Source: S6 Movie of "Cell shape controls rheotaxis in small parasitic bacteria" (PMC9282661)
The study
The authors place small parasitic bacteria that glide on surfaces (three Mycoplasma species) in a glass flow chamber connected to a syringe pump, apply flow of controlled speed, and record how the cells move.

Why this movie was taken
Most of the work is on M. pneumoniae; this movie extends the test to a distantly related species, M. mobile, first isolated from fish gills. According to the methods, the M. mobile strain is gli521(P476R), an adhesive mutant, in phosphate-buffered saline with 10% horse serum, without the room heating used for M. pneumoniae (velocity plots for this species were measured at 25°C). Single-panel phase-contrast view with no fluorescent marker; cells appear dark on grey. Fluid flow of 1.7 mm/s enters from the right side of the image starting at 10 s; the label "Flow ON" marks it. The printed clock runs from 00:00 to 00:29 (apparently min:s), 293 frames, so about 0.1 s apart. Area 80 µm × 60 µm.

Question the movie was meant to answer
Does fluid flow change the movement of M. mobile cells on the glass, and if so, how?

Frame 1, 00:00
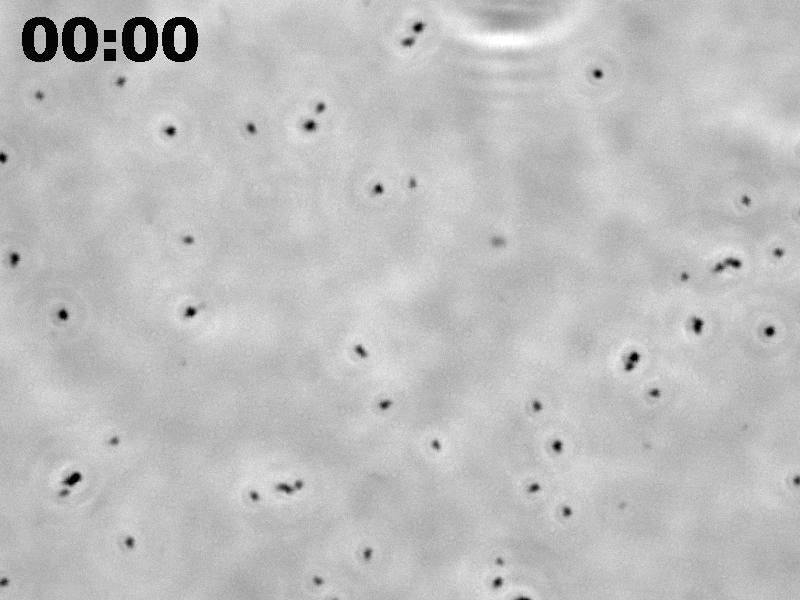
The system is a population of *Mycoplasma mobile*, wall-less bacteria under a micrometre long that live on fish gills and crawl over surfaces without flagella or pili. In earlier work, each flask-shaped cell was found to glide in the direction of its tapered end, at about 2–4 µm/s near 25°C. Hundreds of gliding units around the "neck" do the work: an internal ATP-driven motor is thought to pull through the crank protein Gli521 on the leg protein Gli349, which catches, pulls and releases sialylated sugars. On this glass, those sugars are probably supplied by serum glycoproteins. The *gli521*(P476R) mutant is used here for its strong adhesion.

The experiment asks what drag does to a cell held mainly near its front: the cell might detach, slip downstream, stall, or be turned into a particular heading.

The cells are now in the pre-flow baseline, with no "Flow ON" label. Several dozen lie scattered over the glass, most of them single and some in pairs or small clusters. The slightly elongated ones point in varied directions, so no shared alignment is evident. Most are sharp, consistent with attachment to the glass; a few faint ones may be above it. One frame cannot show gliding, and their front ends cannot be reliably identified.

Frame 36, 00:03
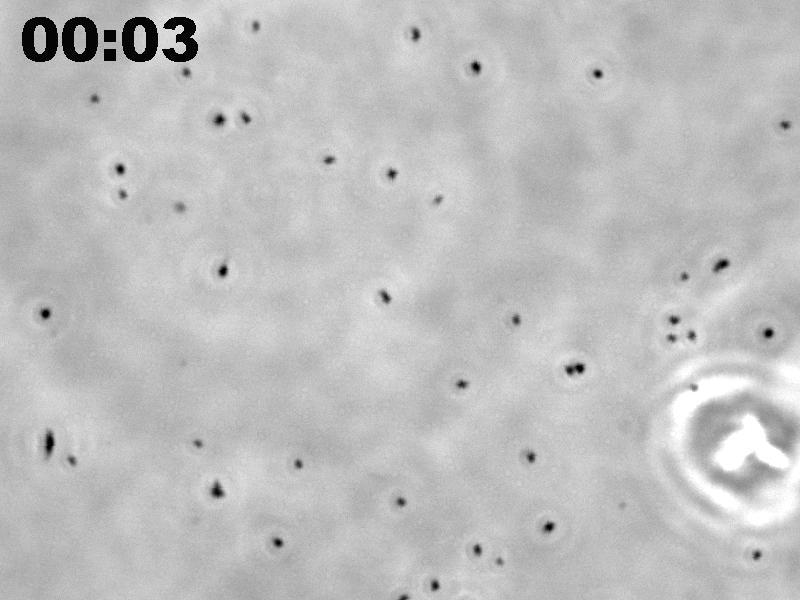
Before the pump starts, most cells are gliding under their own power. They stay sharply focused at the glass and advance steadily at roughly 2–2.5 µm/s, in the range known for this species, so the strongly adhesive mutant's legs must still release as well as grip. Headings differ from cell to cell, and several cells follow arcs or small loops, often clockwise as displayed. This bias may reflect uneven pulling by legs across the neck; earlier work on this species reported mostly leftward turning, but image handedness is unknown here.

Contacts are temporary: a touching pair near the flow-inlet side separates, and one member joins other cells. A few cells barely move, perhaps because they are inactive or stuck.

One blurred cell, probably off the glass, drifts about 9 µm/s in the future downstream direction, as does passing debris, more rapidly. The baseline therefore has weak residual flow, yet the gliding cells show no common heading.

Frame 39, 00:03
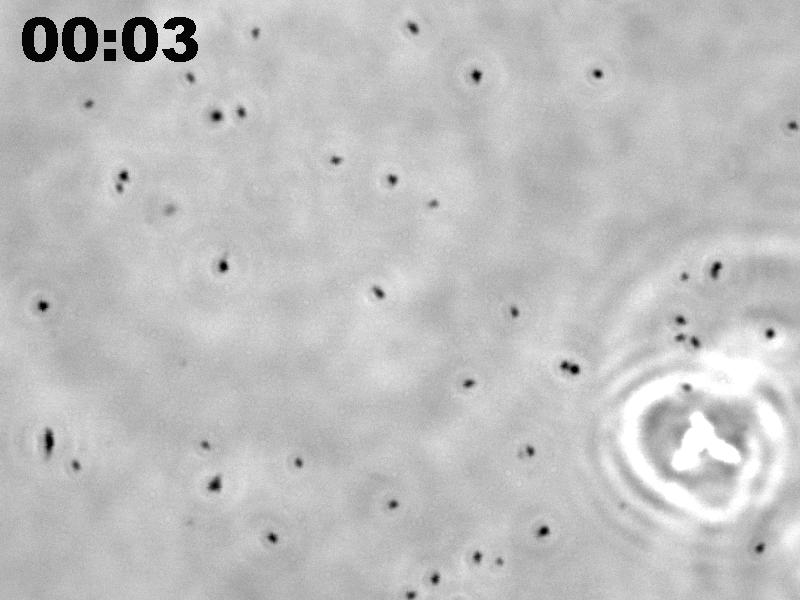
The baseline is unchanged over these 0.3 seconds: most cells keep gliding, each on its own heading. Typical steps are 0.6–0.9 µm, about 2–3 µm/s, so the leg cycle probably runs normally. Three neighbouring cells on the inlet side, and others elsewhere, advance upstream while the large out-of-focus debris passes them downstream at roughly 15 µm/s. The weak residual flow therefore neither carries attached cells along nor sets their direction, and adhesion and motor force appear to outweigh its drag.

Two cell pairs swivel by tens of degrees as they move, one each way as displayed. Their opposite turns argue against a common torque from the fluid; unequal pulling by the two partners is a likelier cause. Elsewhere two cells close from about 2.5 to 1.2 µm apart, probably by chance. Several cells stay put beside moving neighbours, which suggests that inactivity or firm sticking is a property of the individual cell.

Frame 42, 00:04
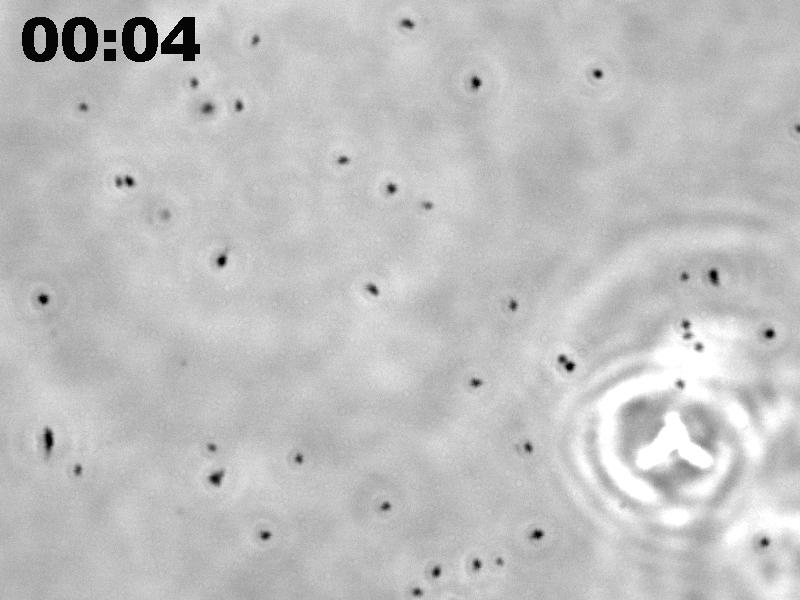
The population is still gliding on independent headings, but one cell now seems to be loosening its hold on the glass. This cell, the larger of two close neighbours on the downstream side, blurs within about 0.2 s while shifting roughly 1.2 µm. Its neighbour stays sharp, so this is not a general loss of focus. The blurred cell then barely moves in the last 0.1 s instead of drifting away, so it is probably still held by some legs with its body tilted up, although full detachment remains possible.

Nearby, two cells that had been converging glide past each other about 1.1 µm apart, so the line joining them turns by about 70°, clockwise as displayed. Such a turn needs no pull between partners, because each cell simply keeps to its own course.

Elsewhere steps remain near 0.6–0.8 µm, and cells advance upstream as well as downstream while the debris passes downstream at about 9–10 µm/s. Residual flow has thus eased slightly with no visible effect on gliding. The inactive cells remain in place.

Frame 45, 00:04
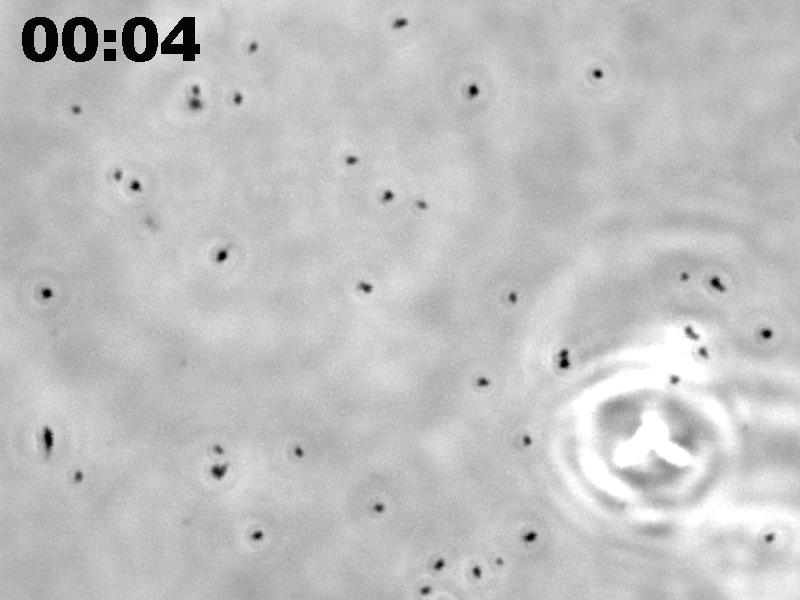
The population is still gliding in its pre-flow state, and the loosened cell is now moving with the fluid. Over 0.3 s this blurred cell shifts a little over 1 µm downstream, roughly 4 µm/s and about half the debris speed of 7–8 µm/s. That favours at least partial detachment, weakening the earlier idea that it was held tilted by its legs; it could be drifting in the slower fluid close to the glass or catching intermittently. Its original neighbour glides away, and a different small, sharp cell gliding in across the flow ends beside it, though contact does not prove binding. A fainter cell nearby also drifts downstream, at about 5–6 µm/s.

Attached cells behave differently: single cells advance upstream or downstream by a similar 0.6–0.8 µm, so motor force still sets their course. Encounters remain brief. The two downstream-side cells that had passed each other separate from about 1.1 to 2.0 µm, while two cells near the inlet side come together. Two other close pairs swivel in opposite directions as displayed, suggesting unequal pulling by the partners rather than a common fluid torque.

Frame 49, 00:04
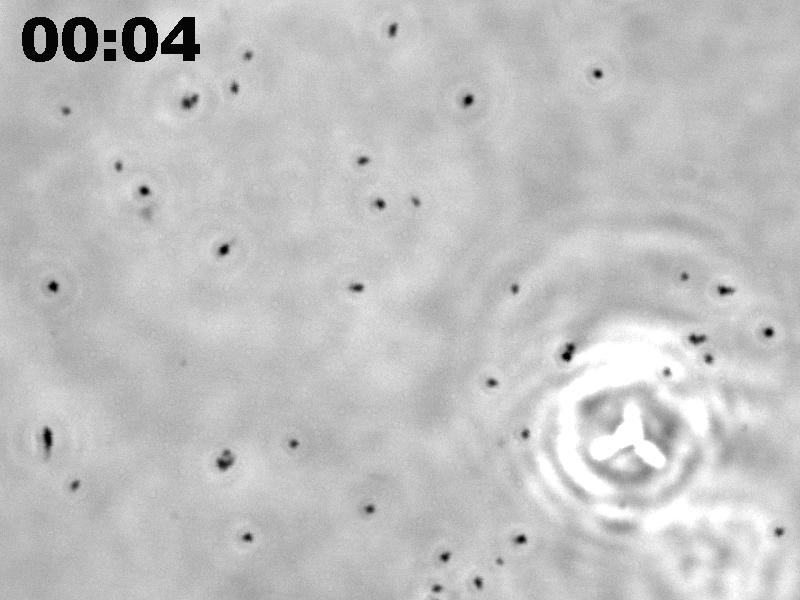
The cells keep gliding in the pre-flow state while the residual flow weakens further: the debris now passes downstream at only about 6 µm/s. Attached cells do not slow with it. Typical steps are 0.9–1.0 µm in 0.4 s, still 2–3 µm/s, upstream, downstream and across the flow. Their speed evidently comes from the leg motors.

The loosened cell has slowed to roughly 2 µm/s and the small cell that glided in beside it has moved up against it, so the two now look joined. This fits renewed contact with the glass or with the newcomer, but weaker flow alone could also slow it. The fainter drifting cell now shifts about 1 µm, mainly across the flow, perhaps by Brownian motion or intermittent catching.

Other encounters continue: a single cell closes about 1 µm to reach a small cluster, and the separating downstream pair widens to about 3.5 µm. On the inlet side, two pairs rotate counterclockwise and one clockwise as displayed, which favours unequal pulling by the partners over a common fluid torque.

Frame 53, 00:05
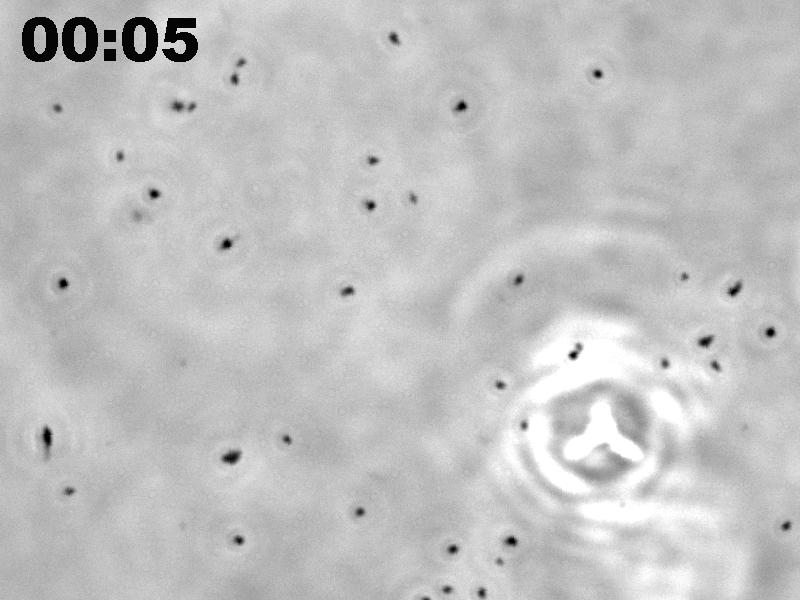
The mycoplasmas keep gliding before the pump starts, and the pair that looked joined has come apart. Its blurred, loosened member moves about 1.1 µm downstream in 0.4 s while its partner steps about 0.9 µm across the flow, leaving roughly 1.4 µm between them. The contact was therefore brief. At almost 3 µm/s the loosened cell could be drifting in slow fluid near the glass or gliding while partly attached; speed alone cannot decide. The faint cell nearby again drifts downstream at a similar speed.

Attached cells still advance 0.8–1.1 µm, upstream, downstream and across, against residual flow that carries the debris at about 6 µm/s. Two inlet-side pairs turn further counterclockwise as displayed, but a third travels about 0.9 µm upstream almost without turning, so its partners probably pull in nearly the same direction. Toward the downstream side, two single cells close from about 3.5 to 1.8 µm. The immobile cells stay put.

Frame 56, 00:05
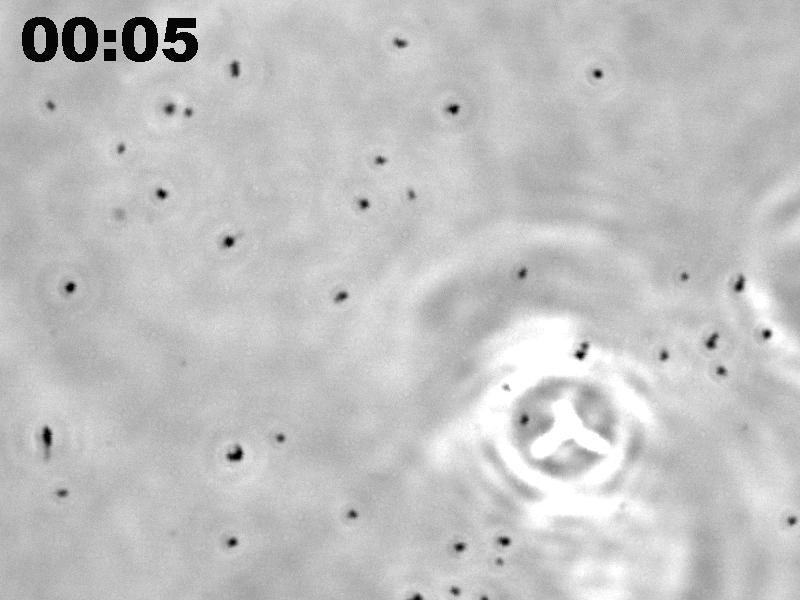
The attached mycoplasmas keep gliding normally although the residual flow has picked up before the pump label: the debris now passes downstream at about 13 µm/s, twice its last rate, and more follows from the inlet. Single cells still step 0.7–0.9 µm in 0.3 s, upstream, downstream and across, so leg traction comfortably outweighs this drag.

The surge helps separate the two doubtful cells. The faint cell doubles its downstream speed to about 6 µm/s and blurs further, as expected of a cell drifting free. The loosened cell stays near 3 µm/s, which favours partial attachment or gliding over free drift, though slow fluid near the glass is not excluded. It is now about 2 µm from its former partner.

The two converging downstream-side cells now touch. Two inlet-side pairs turn further counterclockwise as displayed, while the third again moves upstream almost without turning, so the stronger flow has not imposed a common rotation.

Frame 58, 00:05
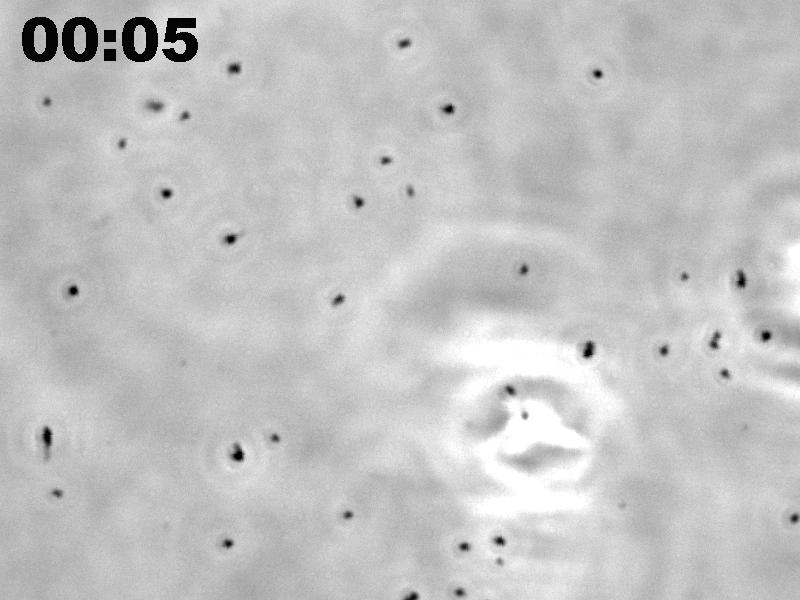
The loosened cell now appears to be giving up its hold on the glass. In 0.2 s it is carried about 1.4 µm downstream, roughly 7 µm/s, more than twice its recent speed and faster than the usual gliding range. It blurs further and smears along the flow, and the gap to its former partner grows to about 3 µm. This weakens my earlier preference for partial attachment: free drift in slow fluid near the glass is now likelier, though occasional leg contact remains possible. The fainter drifting cell is also carried downstream and almost fades from focus.

Firmly attached cells still take motor-sized steps of about 0.45–0.6 µm, upstream as well as downstream, while debris passes at about 16 µm/s. Their bound legs evidently still resist this residual drag.

One downstream-side pair swings sharply from across the flow to nearly along it. Two inlet-side pairs keep turning counterclockwise as displayed, while the third again advances upstream with little rotation, so no common alignment has appeared.

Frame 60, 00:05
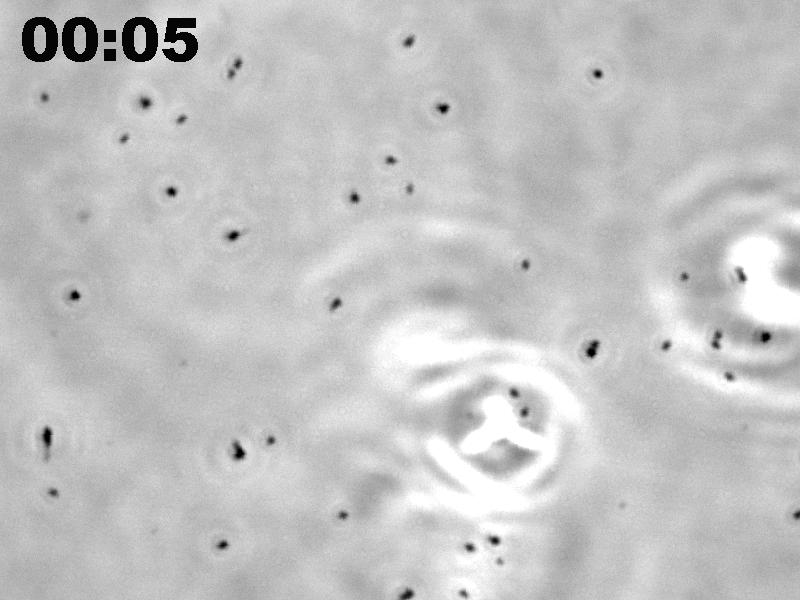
The loosened cell has probably caught the glass again. It travels about 0.8 µm downstream in the first 0.1 s, then only about 0.2 µm in the second, falling from roughly 8 to 2 µm/s as it becomes dark and sharp beside neighbours that were already in focus. The "giving up its hold" reading therefore looks premature: its legs probably lost most of their bonds briefly, then rebound sialylated sugars. This is plausible for a strongly adhesive mutant, but the surface bond itself is not visible. The fainter cell is still blurred and drifts downstream at about 7 µm/s, while the central debris passes at about 17 µm/s, so the flow had not stopped.

Attached cells still glide 0.5–0.6 µm in 0.2 s. Two neighbours even approach each other, one upstream and one downstream, narrowing their gap from about 3.6 to 2.4 µm. A compact downstream-side pair swings counterclockwise as displayed and opens into two bodies about 1.2 µm apart, suggesting that its partners pull separately.

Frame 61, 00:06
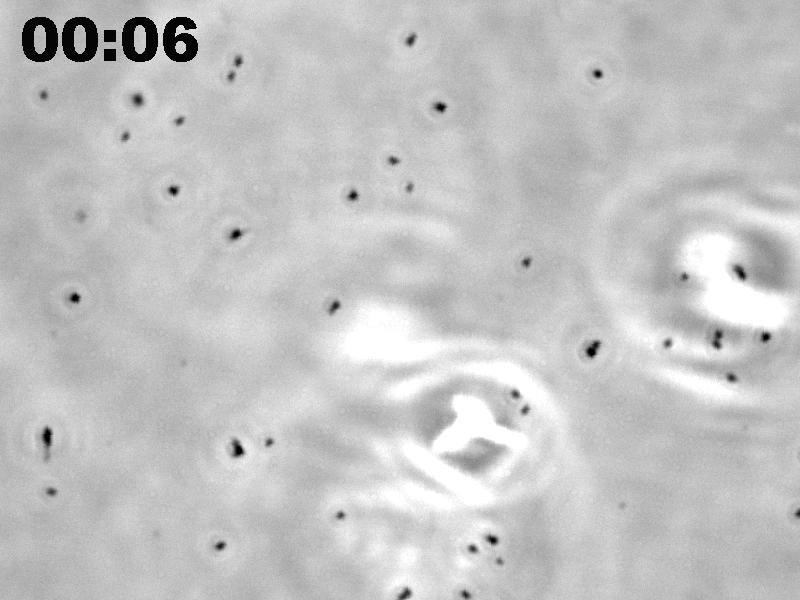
The loosened cell's recapture of the glass does not hold: within 0.1 s it travels another 0.8 µm downstream, roughly 8 µm/s and well above gliding speed, and blurs again while its neighbours stay sharp. The sharpening just before was therefore probably only a brief or partial contact. A few legs may be catching and losing sialylated sugars, too few to resist drag for long, although slow drift with bobbing near the glass could look similar.

The attached cells continue to glide under motor power, stepping about 0.2–0.3 µm upstream, downstream or across, which is still about 2.5 µm/s, while debris passes above them at roughly 20–25 µm/s. The downstream-side pair that opened earlier widens from about 1.1 to 1.6 µm, supporting separate pulling by its partners. The two approaching cells beneath the central debris narrow their gap further, from about 2.2 to 1.8 µm. No common heading has emerged before the pump label.

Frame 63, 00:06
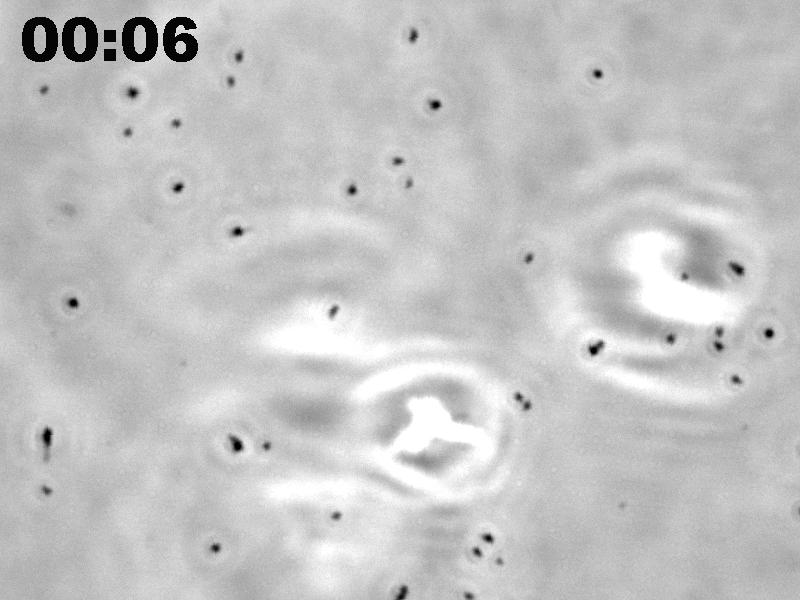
The loosened cell is probably regaining contact with the glass just as the residual flow surges. It first jumps about 0.7 µm, mainly across the flow, too quickly for normal gliding and more like Brownian motion or swinging on a few bonds. It then darkens, sharpens and shifts only about 0.4 µm downstream while the debris accelerates from roughly 12 to 30 µm/s. Slowing as the fluid speeds up argues for leg binding over free drift, though its earlier contact was brief. The faint cell instead fades further and is carried about 1.4 µm downstream.

Attached cells take even steps throughout, totalling about 0.5–0.6 µm upstream, downstream or across, so the surge neither slows nor turns them visibly. The downstream-side pair widens its gap from about 1.6 to 2.6 µm, each partner gliding away, and the two approaching cells near the central debris close from about 1.9 to 1.1 µm, almost touching.

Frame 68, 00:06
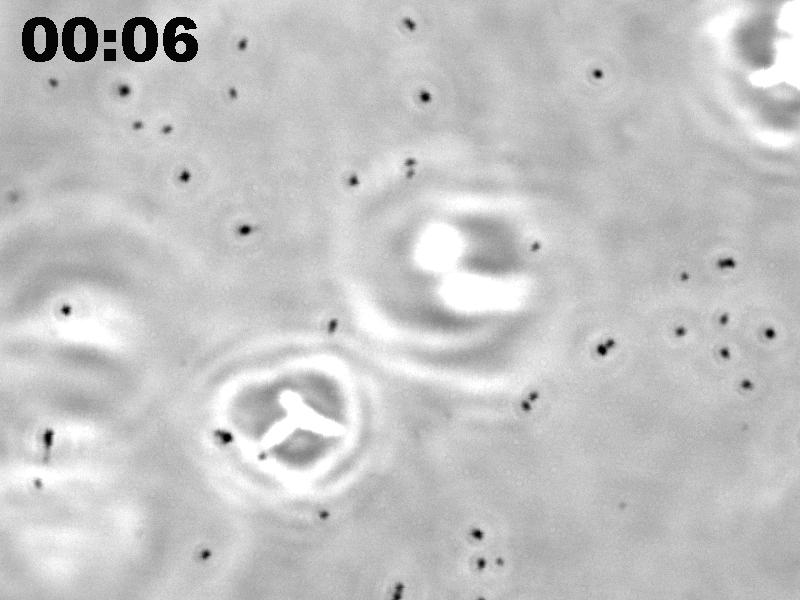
The attached cells keep gliding under their own motors through a stronger residual surge. Debris passes at about 27 to 45 µm/s, probably depending on height above the glass, yet cells take even steps totalling about 1.0–1.2 µm in 0.5 s, still near 2.4 µm/s. Several inlet-side cells advance upstream while others glide downstream. Bound legs evidently still hold and pull against this drag, though it remains far below the planned 1.7 mm/s.

The faint cell behaves like a free one: it stays blurred and is carried downstream at about 11 µm/s. The loosened cell, if I have followed it correctly, stays dark and sharp and moves steadily at about 2 µm/s, supporting leg reattachment.

Contacts remain brief. Two stacked inlet-side cells part from about 1.4 to 3.4 µm, while two central cells close from about 2.5 to 1.2 µm. The two cells that had been converging beneath the central debris now meet and work round each other, their joining line turning about 100° counterclockwise as displayed. This looks more like two gliders sliding past one another than a joined pair being turned.

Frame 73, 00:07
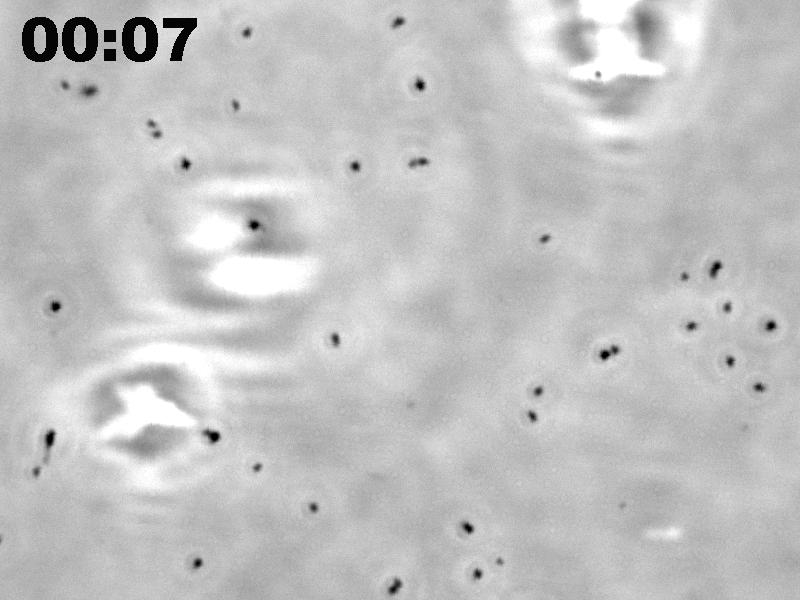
One downstream-side cell, probably the loosened one, is losing its hold again, while the attached population glides as before. It starts dark and sharp, then accelerates over 0.5 s, travelling about 3.5 µm downstream and blurring. That averages 7 µm/s, faster than usual gliding, so the apparent leg reattachment did not last. Probably too few legs rebound to resist the residual flow, which still carries debris at about 30–45 µm/s.

Attached cells keep their motor-sized steps, about 1.1–1.4 µm each, and several inlet-side and central cells advance upstream. One immobile cell keeps its place as large debris passes over it, so its bonds to the glass hold even without gliding.

Partners still pull independently: a central pair swivels by roughly 90°, from across the flow to along it, while another pair on the inlet side turns away from the flow axis. One pair widens from about 1.3 to 2.5 µm, and two downstream-side cells close from about 2.9 to 1.2 µm. No common heading has appeared.

